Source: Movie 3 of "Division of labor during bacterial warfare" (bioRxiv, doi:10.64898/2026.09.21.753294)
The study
The authors use time-lapse microscopy, microfluidics and simulations to study colicin E2, a plasmid-encoded nuclease toxin that Escherichia coli producer cells release by lysing. Producers also carry an immunity protein against it.

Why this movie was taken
It is a competition assay in small, spatially structured populations under continuous flow. Three microfluidic growth chambers are shown side by side. Each is about 25 µm wide, 100 µm long and 1.4 µm high, closed at one end and open to a channel of flowing fresh medium at the other; the cropped view may not show the full length. Colicin-producing "attacker" cells (strain BZB1011) carry no fluorescent label and look dark. Colicin-sensitive cells constitutively express mKate2 (red/maroon) and carry a PrecA-sCFP3A reporter (cyan), which reports the DNA damage (SOS) response. Attacker lysis has no colour marker here. Images were taken every 3 min at 37°C; the printed clock runs from 0 to 528 min. No scale bar is visible in the first and last frames.

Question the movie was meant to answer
Does the DNA damage reporter change in sensitive cells sharing a chamber with attackers, when and where, and how does the space occupied by each strain change over time?

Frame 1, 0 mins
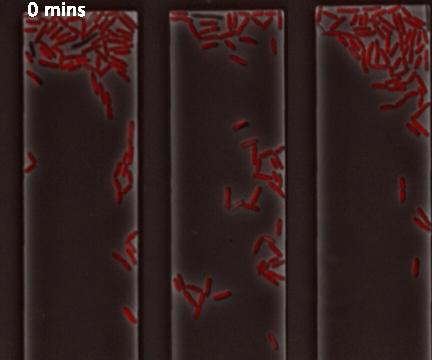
Two E. coli strains share each dead-end chamber: a sensitive majority and a few colicin E2 producers. From other work, a producer's own SOS response switches on the colicin operon in a small fraction of cells, which make the toxin with its immunity protein and a lysis protein, then burst. Released colicin binds the BtuB receptor on sensitive cells, enters with help from OmpF and the Tol system, and cuts their DNA. RecA then activates on the damaged DNA, LexA cleaves itself, and the recA promoter is derepressed, so sCFP3A reports a hit after a delay for expression and maturation. Producers survive because immunity protein blocks the nuclease.

The experiment asks whether rare, suicidal toxin release can overturn numerical disadvantage where diffusion, flow and growth pushing cells toward the outlet all matter.

At the start, sensitive cells dominate, packed at the closed end and scattered in small groups farther out, with much space still empty. Unlabelled, attacker-like rods lie among them at the closed end: a few in the first chamber, about one in the second and none I can clearly identify in the third. The mKate2 cells are short rods without evident sCFP3A, so there is no sign yet of substantial DNA damage or blocked division.

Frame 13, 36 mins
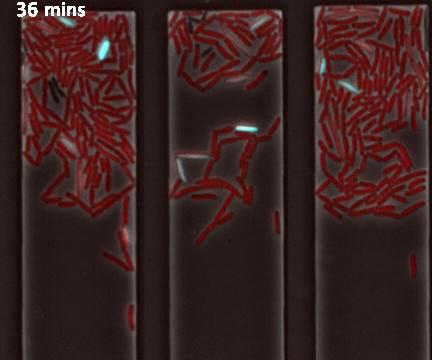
The sensitive population is still winning by growth. mKate2 cells have roughly filled the inner half of the first and third chambers, while most outer groups in the second have been lost toward the outlet. Expansion also carries the first chamber's unlabelled attackers away from the closed end, and the second chamber's lone attacker seems to have become two or three.

Individual sensitive cells have meanwhile entered an SOS response: sCFP3A appears by about 12 min and climbs steadily in a handful of cells, while most direct neighbours stay dark for it. The responders do not cluster around attackers, and some lie in the third chamber, where I still see no clear producer. Because the reporter needs time to be made and mature, the earliest damage probably predates the movie or falls near its start. Uptake of a little colicin, perhaps already present when the mixed cells were loaded, would fit. Spontaneous damage is less likely, since the study reports no RecA induction in chambers holding only sensitive cells, but I see no attacker lysis that would settle it.

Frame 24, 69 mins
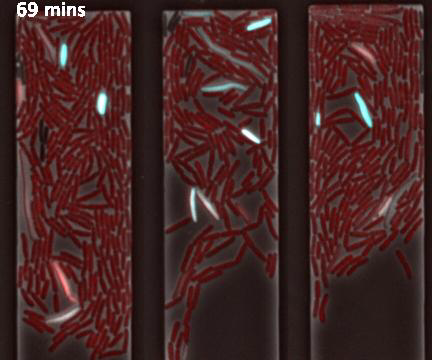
Most sensitive cells keep growing and dividing, so they still outpace the toxin at the population level. In the first and third chambers, mKate2 cells reach far toward the outlet. Between 57 and 63 min the outermost cells are lost, probably sheared off by flow, and growth refills the first. In the second, expansion closes the gap between the closed-end group and its outer neighbours.

The damaged cells have dropped out of this growth. sCFP3A rises in several cells that remain single while neighbours multiply, and some in the second chamber become filaments, consistent with the SOS inhibitor SulA blocking FtsZ. Other undivided cells gain mKate2 with little sCFP3A; perhaps stalled growth no longer dilutes the protein, or severe damage limits reporter synthesis.

Responders remain scattered, without a spreading wave. Attackers remain few: the first chamber's drift outward, while some of the second's hold a closed-end corner, where expansion is less likely to expel them.

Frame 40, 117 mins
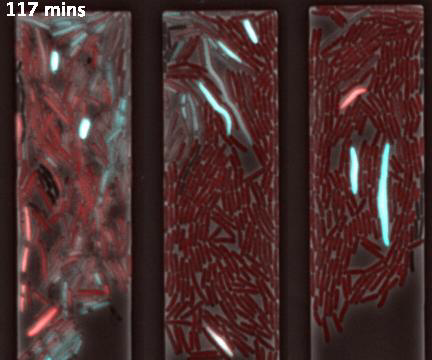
The first chamber's balance tips: its sensitive population stops expanding and becomes damaged almost en bloc. Growth fails first. Outward movement in mid-chamber falls from about 2.5 µm per 3 min at 75 min to less than 0.5 µm from 90 min. Cell outlines start to fade at 81–84 min, including near the attackers beside one wall, and have faded through the chamber by 93 min. The other two chambers stay crisp, so this is a change in the cells rather than focus; swelling or a weakened envelope is possible. sCFP3A follows only from about 102 min, mainly at the closed end, opposite wall and outlet. A burst of diffusing colicin from one or more lysed producers, whose lysis I cannot see, would explain this speed. Cells nearer the source may be too badly damaged to express the reporter, while less exposed cells still can. The remaining attackers keep sharp outlines and have increased slightly, consistent with immunity.

In the second chamber, a similar but local patch with weak sCFP3A appears between 108 and 117 min near attackers. The third chamber's sensitive cells still divide around isolated, lengthening SOS filaments and refill space lost at the outlet; dark rods along its wall suggest producers are present there after all.

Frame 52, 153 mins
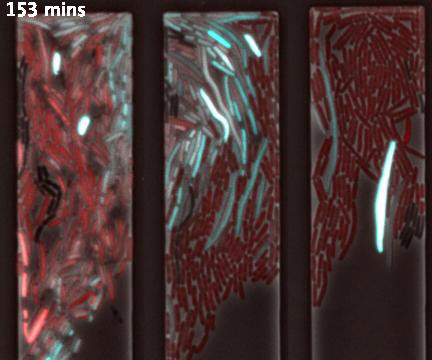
The second chamber's damage now spreads as an outward-moving zone. From the attackers near the closed end and side wall, sCFP3A appears in more neighbours and, after about 135 min, in long filaments farther out, while sensitive cells beyond still look short and undamaged. Nearby bright cells barely move, so the spread is mostly new recruitment, although filament elongation extends it. This gradient fits colicin diffusing from a lysed producer I cannot see. Unlike most of the first chamber, these cells still make reporter, suggesting a milder dose.

The first chamber's sensitive mass is nearly motionless, yet it brightens steadily in mKate2. This stable protein is probably still being made or maturing, and no growth dilutes it, so the arrested cells are not simply empty. The central attackers lengthen and multiply into a folded chain: nutrients still reach them, and immunity holds.

In the third, growth carries one SOS filament outward and out of view, while another lengthens along the wall and the attackers multiply opposite. Between 147 and 153 min, outer cells vanish from both growing populations, probably through flow, costing sensitive cells space without killing them.

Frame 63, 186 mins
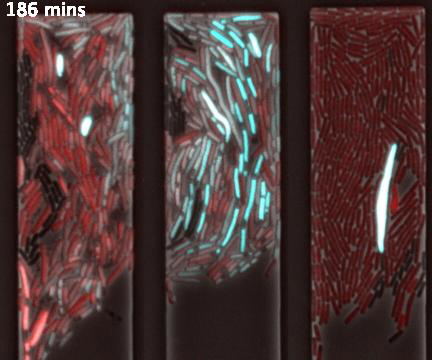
The second chamber's sensitive population now collapses too. Between 159 and 165 min its cells still look vigorous, then stop: outer cells disappear toward the outlet, and those remaining lose clear mKate2 contrast and barely move afterward. SOS filaments simultaneously become shorter, brighter segments separated by gaps, so probably cytoplasm condensed or some compartments emptied rather than many divisions resuming together. A second, larger colicin release would fit, but I see no lysis, and this is abrupt for DNA damage alone. The third chamber keeps growing, arguing against a shared medium failure.

Immune attackers exploit the arrest: the first chamber's wall group and chain thicken, and the second's small groups enlarge among stalled neighbours. The first chamber's sensitive rods sharpen only slightly between 177 and 186 min, partly together with the second's, so focus probably contributes; they do not move or divide again, so this is not recovery.

In the third, sensitive growth fills the gaps, expels the weaker SOS filament and pushes attackers toward the outlet; the brightest filament has stopped elongating.

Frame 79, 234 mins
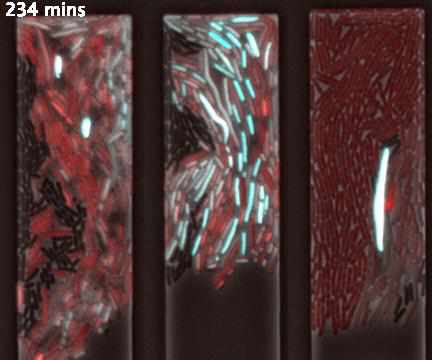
Attackers now gain ground through growth, because immunity lets them divide while their neighbours are arrested. In the first chamber the wall group thickens and the central chain spreads into a broad patch, pushing stalled sensitive cells aside and carrying some outer ones toward the outlet. In the second, the attackers beside the wall enlarge, and the outer group wedges between arrested cells and reaches the open front by about 225 min; some sensitive cells there are then lost. Most SOS segments neither elongate nor divide, suggesting lasting arrest, while mKate2 builds up in the stalled cells around them.

The third chamber's sensitive cells keep growing and flow past the stationary SOS filament until about 225 min. One long, pale cell, resembling earlier filaments before their reporter appeared, moves outward among them from about 213 min, so isolated damage continues. From 228 min the cells near the filament's outer end start to fade, and by 234 min those between it, the adjacent wall and the outlet have lost outlines and mKate2 contrast, while cells across the chamber stay crisp. Attackers sit near the outlet, with dark rods also at the filament's inner tip, so nearby colicin release is likely, though I see no lysis. No clear new sCFP3A appears there yet, consistent with reporter delay or damage too severe for expression.

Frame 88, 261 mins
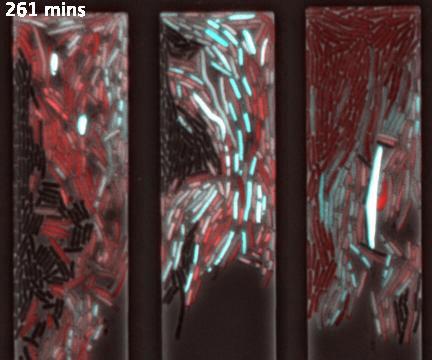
The third chamber's colicin damage now becomes a spreading SOS front. Cells that lost contrast beside the filament begin showing weak sCFP3A by about 240–243 min, favouring reporter delay over damage too severe for expression. Signal then appears around the filament and, by 252–261 min, in elongating cells toward the opposite wall and closed end. That inward spread runs against growth-driven cell movement, so diffusing colicin probably recruits new cells, with unequal reporter delays contributing. Cells at the closed end remain mostly free of signal. Outer sensitive cells vanish between 234 and 240 min, probably through flow; growth refills the gap by about 252 min, but some of these cells then join the response.

Attackers keep converting arrest into territory: the first chamber's form thicker, aligned stacks, and the second's wall group enlarges. At the second chamber's front, one attacker appears to elongate without dividing, possibly in its own SOS response, though it carries no reporter to test this.

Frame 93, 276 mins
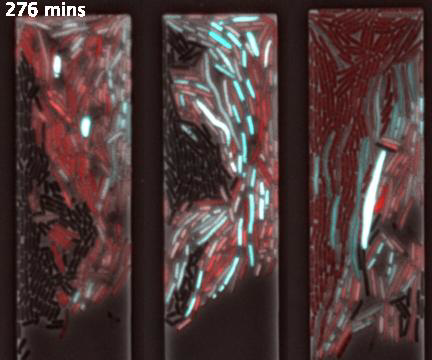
In the third chamber, growth now competes with the toxin: dividing sensitive cells at the closed end push SOS-positive cells toward the outlet. The cluster beside the wall opposite the bright filament slides outward and is out of view by about 273 min, replaced by short cells mostly without sCFP3A. Colicin exposure was therefore probably a brief, uneven pulse. Several survivors along this moving stream still become SOS filaments, and others lengthen toward the closed end behind the arrested mass, perhaps because it blocks their exit. Damage has thus not stopped spreading, but clearance outpaces it along the free wall.

The first chamber has no such renewal. Its attackers close around an island of arrested sensitive cells, and between 273 and 276 min outer cells of both strains vanish, probably through flow. In the second, the elongated attacker at the front disappears by 264 min without visible lysis, so washout is as likely. The wall group keeps expanding against largely static SOS segments.

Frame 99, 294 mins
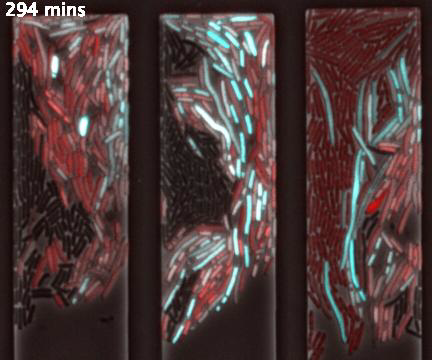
The third chamber's brightest SOS filament is lost within one 3-minute interval, between 276 and 279 min. It was wedged among neighbours that stay in place, and a faint grey track persists where it lay, so the swollen, long-arrested cell probably burst rather than washed out. Its sCFP3A therefore disappeared with its contents, not because its DNA was repaired.

The sensitive cells lying against that track do not clearly fill it, but their sCFP3A climbs strongly by 294 min, showing that SOS expression continues in cells already hit. Along the free wall, growth carries most filaments outward and replaces them with short, signal-free cells. One filament near the closed end still lengthens, though, so damage persists even in the renewing region.

In the second chamber, immune attackers dividing beside the wall push arrested cells toward the outlet. The first chamber's attackers lose part of their outer stack, leaving gaps near the front: proximity to flow makes their territory vulnerable despite immunity.

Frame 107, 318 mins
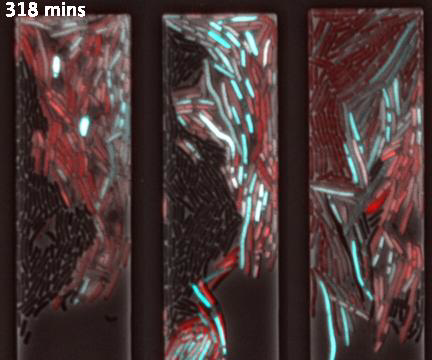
The third chamber's renewing sensitive stream is now hit as well. Until about 309 min short, signal-free cells along the free wall still push the SOS filaments outward. By 315–318 min their successors are longer, disordered and paler in mKate2, with weak sCFP3A emerging, and closed-end cells are lengthening too. Division has apparently stopped while growth continues, as expected early in SOS, so a fresh colicin dose is likely, though I see no lysis. Clearance therefore protected this wall only temporarily. The inner part of the bright central filament disappears within one interval, between 312 and 315 min, probably by bursting as its cells' contents escape, and a neighbouring filament swings across the stream, which may impede its exit.

In the second chamber, growing attackers push the arrested front group outward; between 315 and 318 min it shifts abruptly and nearly detaches, so flow probably helps. The first chamber's attackers divide into the gaps they had lost, and the sensitive cluster in their path is expelled. Immunity thus turns arrest into territory.

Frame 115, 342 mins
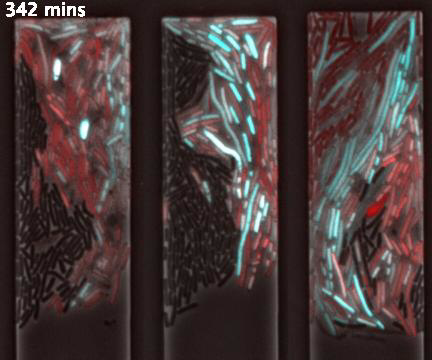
The fresh colicin dose suspected in the third chamber is now borne out: most of its renewing sensitive population enters SOS. sCFP3A brightens first in filaments beside the arrested mass, then by 339–342 min across most of the free-wall stream and in some closed-end cells. Many closed-end cells still show little signal; they may have been reached later, be too damaged to express it, or have escaped a damaging dose. Elongation without division still drives the stream outward. The crosswise filament tilts and is carried along rather than blocking exit, as I had suggested, and the outer fan of filaments is gone by 339 min. Between 339 and 342 min gaps open at the closed end, so cells slid outward, shrank or lysed; whether growth there can refill them is not yet clear.

In the second chamber, flow removes the nearly detached front group by 321 min, and the last sensitive cells ahead of the attackers are lost by 333 min. Immune attackers then occupy that front, while arrested cells persist along the opposite wall. The first chamber's attackers loosen and wedge farther into stalled neighbours.

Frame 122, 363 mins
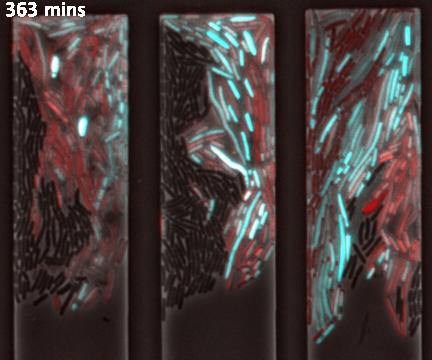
In the third chamber, the damaged sensitive population clears itself by filamenting: cells still elongate without dividing and push outward along the free wall. The crosswise filaments at its front are lost between 345 and 354 min, and the stream surges past where they lay, then pauses for a few minutes after about 357 min. The surge was probably release of packed cells once the front gave way, so the pause need not mean that growth has stopped. sCFP3A is now strong in the following filaments and new in several cells deeper along the wall, so the response is maturing. The closed-end gaps refill with long cells, so growth, though not visible division, still replaces losses there. Loss of the front also exposes the central attackers, which persist but gain little ground.

In the second chamber, inner attackers wedge toward the opposite wall, squeezing the arrested cells to a narrow neck. Farther out, however, arrested cells lean into space the attackers held, as flow probably strips the attackers' front. In the first, attackers close over their sensitive island but also lose outer cells.

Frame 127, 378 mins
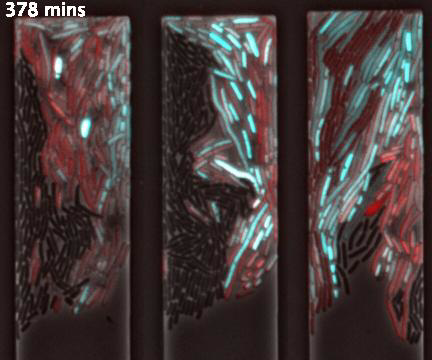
In the third chamber, damaged sensitive cells still convert growth into outward movement. The free-wall stream carries its brightest SOS filaments steadily outward from 363 to 372 min, and they are lost at the outlet by 375 min, although little moves between 375 and 378 min. The replacements along the wall have little sCFP3A, beside a strongly positive chain of short segments, which could be divided cells or a filament with condensed cytoplasm.

Toward the closed end, sCFP3A rises in many long filaments, so reporter delay explains much of their earlier low signal. Neighbours with little signal remain, perhaps hit later, expressing poorly or spared.

The third chamber's central attackers multiply modestly into space beside the stream. In the first and second chambers, immune attackers fill gaps and edge their fronts outward, while most arrested neighbours stay put: growth is gradually replacing attackers lost to flow.

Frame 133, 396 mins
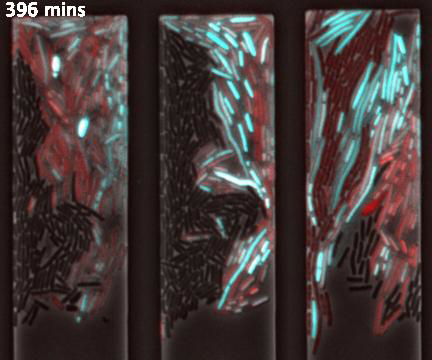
In the third chamber, a sensitive lineage escapes the toxin and renews the population. Cells with little sCFP3A expand from the closed end as aligned, increasingly short rods, so division has probably resumed. Their modest mKate2 fits dilution by rapid growth, in contrast to the brighter, arrested cells along the opposite wall. These low-signal closed-end cells were therefore not simply slow reporters; they probably took up too little colicin or repaired their DNA.

Their growth pushes SOS filaments along the free wall, and flow removes these in batches through 396 min. Filaments near the closed end still brighten, so survivors and damaged cells coexist within a few cell widths. A gap opens in the opposite closed-end corner from about 384 min, perhaps through lysis or displacement of arrested cells.

The third chamber's attackers divide but remain few, hemmed in by arrested cells. In the second, attackers wedge into the neck near the opposite wall; in the first, their front thins as flow strips cells while arrested neighbours barely move.

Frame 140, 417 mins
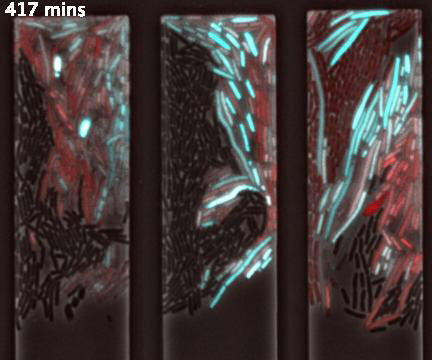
In the first two chambers, immune attackers gain territory while flow trims both strains. Around 402 min outer cells swing across both fronts, and by 408 min many are gone, so a shared flow disturbance is likely. In the first chamber, attackers then bridge to the opposite wall, cutting the arrested sensitive mass off from a small outer remnant. In the second, attacker growth swings the free end of an enclosed SOS filament toward the outlet, while the front, left ragged by the losses, refills by 417 min.

In the third, the escaped sensitive lineage keeps dividing. Its short, low-sCFP3A rods fill the inner free-wall side and carry SOS filaments outward, some of them out of view. Central attackers multiply into the space beside this stream, so both strains now grow side by side. Between 414 and 417 min the stream's outer cells, next to those attackers, lose crisp outlines; this could be a new colicin hit, but no fresh sCFP3A marks it yet.

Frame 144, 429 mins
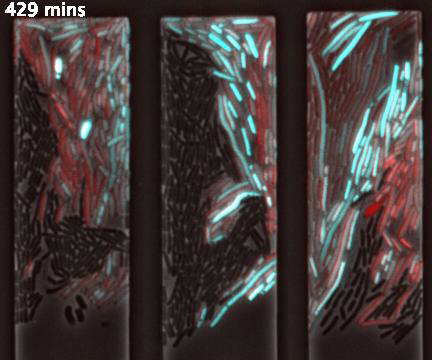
The third chamber's escaped sensitive lineage is now hit by colicin too, which supports the new dose suspected at 417 min. Its short, dividing rods become longer and paler in mKate2, and weak sCFP3A appears from about 426 min, spreading by 429 min through cells between the free wall and the bright filaments. Elongation without division plus a delayed reporter again suggests SOS arrest soon after exposure, though no lysis is visible. Escape therefore looks more like low uptake or repair than stable resistance.

The lineage still grows, so it drives the adjoining SOS filaments outward; the paler cells along the free wall reach the outlet and are lost by 429 min. The filament bundle swings against that wall and parts from the inner filaments, while the multiplying attackers are displaced toward the outlet.

In the second chamber, attacker growth pushes the front and the enclosed filament outward. The first chamber's attackers shift little, and its arrested neighbours stay put.

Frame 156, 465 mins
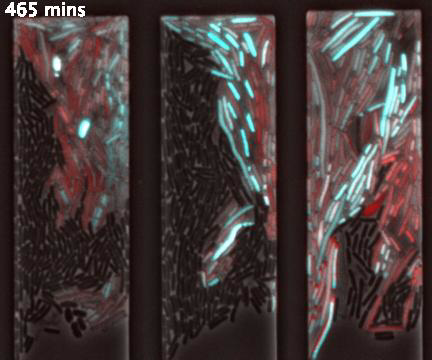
In the third chamber, the escaped lineage's response matures into arrest. Its outward movement drops to almost nothing by about 432 min, just as sCFP3A rises, by 435–441 min, through most of its inner cells as far as the closed end. The gap that opens beside the bright SOS bundle has a different cause: one filament there loses its sCFP3A between 441 and 450 min while its neighbours stay in place, leaving a dark, empty-looking track. That cell probably leaked or burst, and no neighbour grows into the space, which fits arrest. Around it mKate2 contrast is weakest near 447 min and has begun to recover by 465 min; cells there look shorter and misaligned, so cytoplasmic shrinkage is more likely than renewed division. The bundle likewise appears as shorter segments. The attackers lose outer cells to flow by about 441 min but keep growing beside the stalled mass.

In the second chamber, the front SOS filaments stretch toward the outlet at 435 min and are gone by 441 min, leaving mostly attackers there. Attackers then push into the neck, separating the enclosed filament from the inner chain. In the first, they thicken the bridge across the chamber and displace sensitive cells from the attackers' wall.

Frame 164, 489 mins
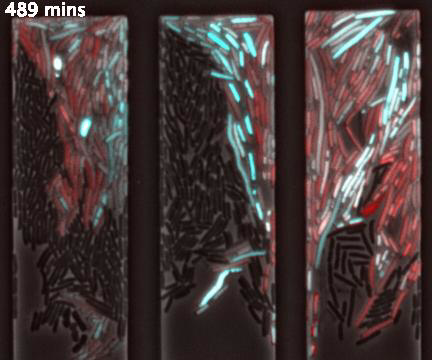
Flow now cuts back all three populations, and what each regains depends on which cells can still grow. Between 480 and 486 min every front loses cells: attackers along the first chamber's wall, much of the second's attacker front, and the third's SOS filaments at the outlet. Near-simultaneous losses of both strains point to a shared flow disturbance rather than colicin. The third's outermost filaments had already slid outward and back, so that movement was passive.

In the third chamber, the inner sensitive cells hardly move, supporting the arrest of the escaped lineage, yet their mKate2 rises steadily while the background and the attackers' sharpness stay the same. Focus cannot explain that: the arrested cells are probably still making or maturing mKate2 without diluting it by growth, as arrested cells did earlier in the other chambers. The attackers beside them divide into stacked rows, now with open space around them.

The second chamber's attackers press the inner SOS chain toward the opposite wall, but losing their front exposes the enclosed filament, which swings outward. The first's bridge survives, while the sensitive remnant beyond it drifts toward the outlet.

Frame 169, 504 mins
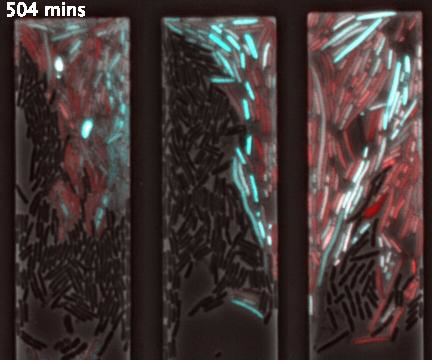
The attackers regain ground by dividing, but losses keep reopening it, while the arrested sensitive cells can only be displaced. In the first chamber, attackers spread outward from the bridge and the sensitive remnant beyond it slides almost out of view by 501–504 min. Attackers along the wall then abruptly loosen, opening space there; the second chamber's attackers become gappier too, so flow probably removed or rearranged cells.

In the second, the exposed SOS filament and much of the sensitive file along the opposite wall are lost by 492 min. Attackers push into the space beyond the inner SOS chain, which shifts slightly outward.

In the third, attackers break their stacked rows and multiply into the open space, while others lengthen between the SOS bundle and arrested cells. The inner sensitive cells barely move and do not visibly divide, so arrest persists, and they go on gaining mKate2.

The first chamber's arrested mass has meanwhile been losing mKate2 slowly since about 230 min, while its outlines only fluctuate. Bleaching or slow turnover or leakage without new synthesis would fit better than sudden lysis.

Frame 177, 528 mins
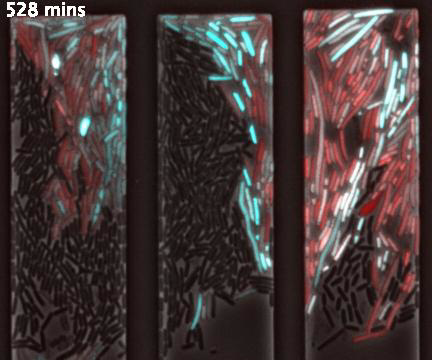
The experiment ends with immune attackers growing around arrested sensitive cells, which remain in place rather than being cleared. In the first chamber, attackers refill the loosened area along their wall and much of the outer space, while the sensitive mass hardly moves and its outlines do not fade further.

In the second, the outer SOS filament swings across the chamber with nearby attackers between 510 and 513 min, emptying one side of the front. That fast, passive shift fits flow. Attackers behind it pack more densely and squeeze the inner SOS chain toward the opposite wall.

The third chamber's attackers multiply modestly. Most sensitive cells there neither move nor visibly divide, and their sCFP3A changes little while mKate2 still climbs: this fits lasting arrest in cells that have kept their contents, not prompt death. Sensitive cells still cover about two-thirds of the visible chamber, against roughly a quarter in the first and a fifth in the second. Colicin has thus probably stopped sensitive growth in all three, but takeover also depends on attacker growth, displacement and flow.

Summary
Colicin E2 producers sacrifice a few lysing cells; immune relatives survive while the released nuclease damages sensitive DNA. RecA then drives LexA self-cleavage, inducing SOS genes and the PrecA reporter (known from other work). Here, sensitive cells began in the majority and filled the chambers by growth, with only isolated SOS cells from about 12 min. Growth then collapsed at about 78–93 min in the first chamber and, after local damage from 108 min, at 159–186 min in the second. The third was hit in apparent pulses at about 228–261, 309–342 and 414–441 min, between which surviving cells renewed it from the closed end. Damaged cells filamented or stalled; attackers kept dividing, wedging into space and pushing arrested neighbours aside, while flow trimmed both strains. Sensitive cells fell from about nine-tenths of each visible chamber at their peak to roughly a quarter in the first and a fifth in the second by 528 min, but still covered two-thirds of the third. Colicin probably stopped growth; displacement and flow determined territory.

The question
Partly answered. The reporter clearly rises in sensitive cells: scattered from 12 min, then in groups at about 102–117 min (first chamber), 108–153 (second) and 240–261, 315–342 and 426–441 (third). Where timing can be compared, it lags the loss of growth or outlines by roughly 10–20 min. Some responses spread through neighbours near attackers, but early responders did not cluster around them. Space is answered more clearly: comparing 0, 186, 318, 417 and 528 min shows sensitive expansion, arrest, then attacker gain, strong in two chambers and modest in the third. Linking each response to colicin remains inference, because I could not identify attacker lysis and the movie shows no toxin-free chamber; the study reports that chambers holding only sensitive cells showed no RecA induction, which supports local colicin. Arrest is clear, but death is not, since no viability marker is present.

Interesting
First, arrest, reporter level and protein content diverge. Many stalled first-chamber cells stay weak in sCFP3A, yet arrested cells in all three chambers gain mKate2 for one to two hours or more after growth stops; in the first two it then slowly fades. Continued synthesis or maturation without dilution explains the rise, and bleaching or leakage the later fall, so arrest probably comes well before loss of contents. The rise is clear, its cause uncertain; test with a translation inhibitor, a viability dye and graded purified colicin.

Second, a low-sCFP3A lineage resumed short-rod growth beside SOS filaments by 396 min, yet entered SOS by 429 min. This suggests low uptake or repair rather than stable resistance; I am moderately sure. Test by lineage tracking, labelled colicin, and re-exposing recovered cells.

Third, arrested cells stay packed at closed ends for hours, while attackers nearer the outlet repeatedly lose cells to flow. A few SOS filaments do empty suddenly, at 276–279, 312–315 and 441–450 min, but their neighbours stay put. Stalled bodies might thus be a barrier that delays takeover. Persistence is clear, the barrier role a guess; test by varying flow, seeding attackers at the closed end, or lysing the arrested cells.

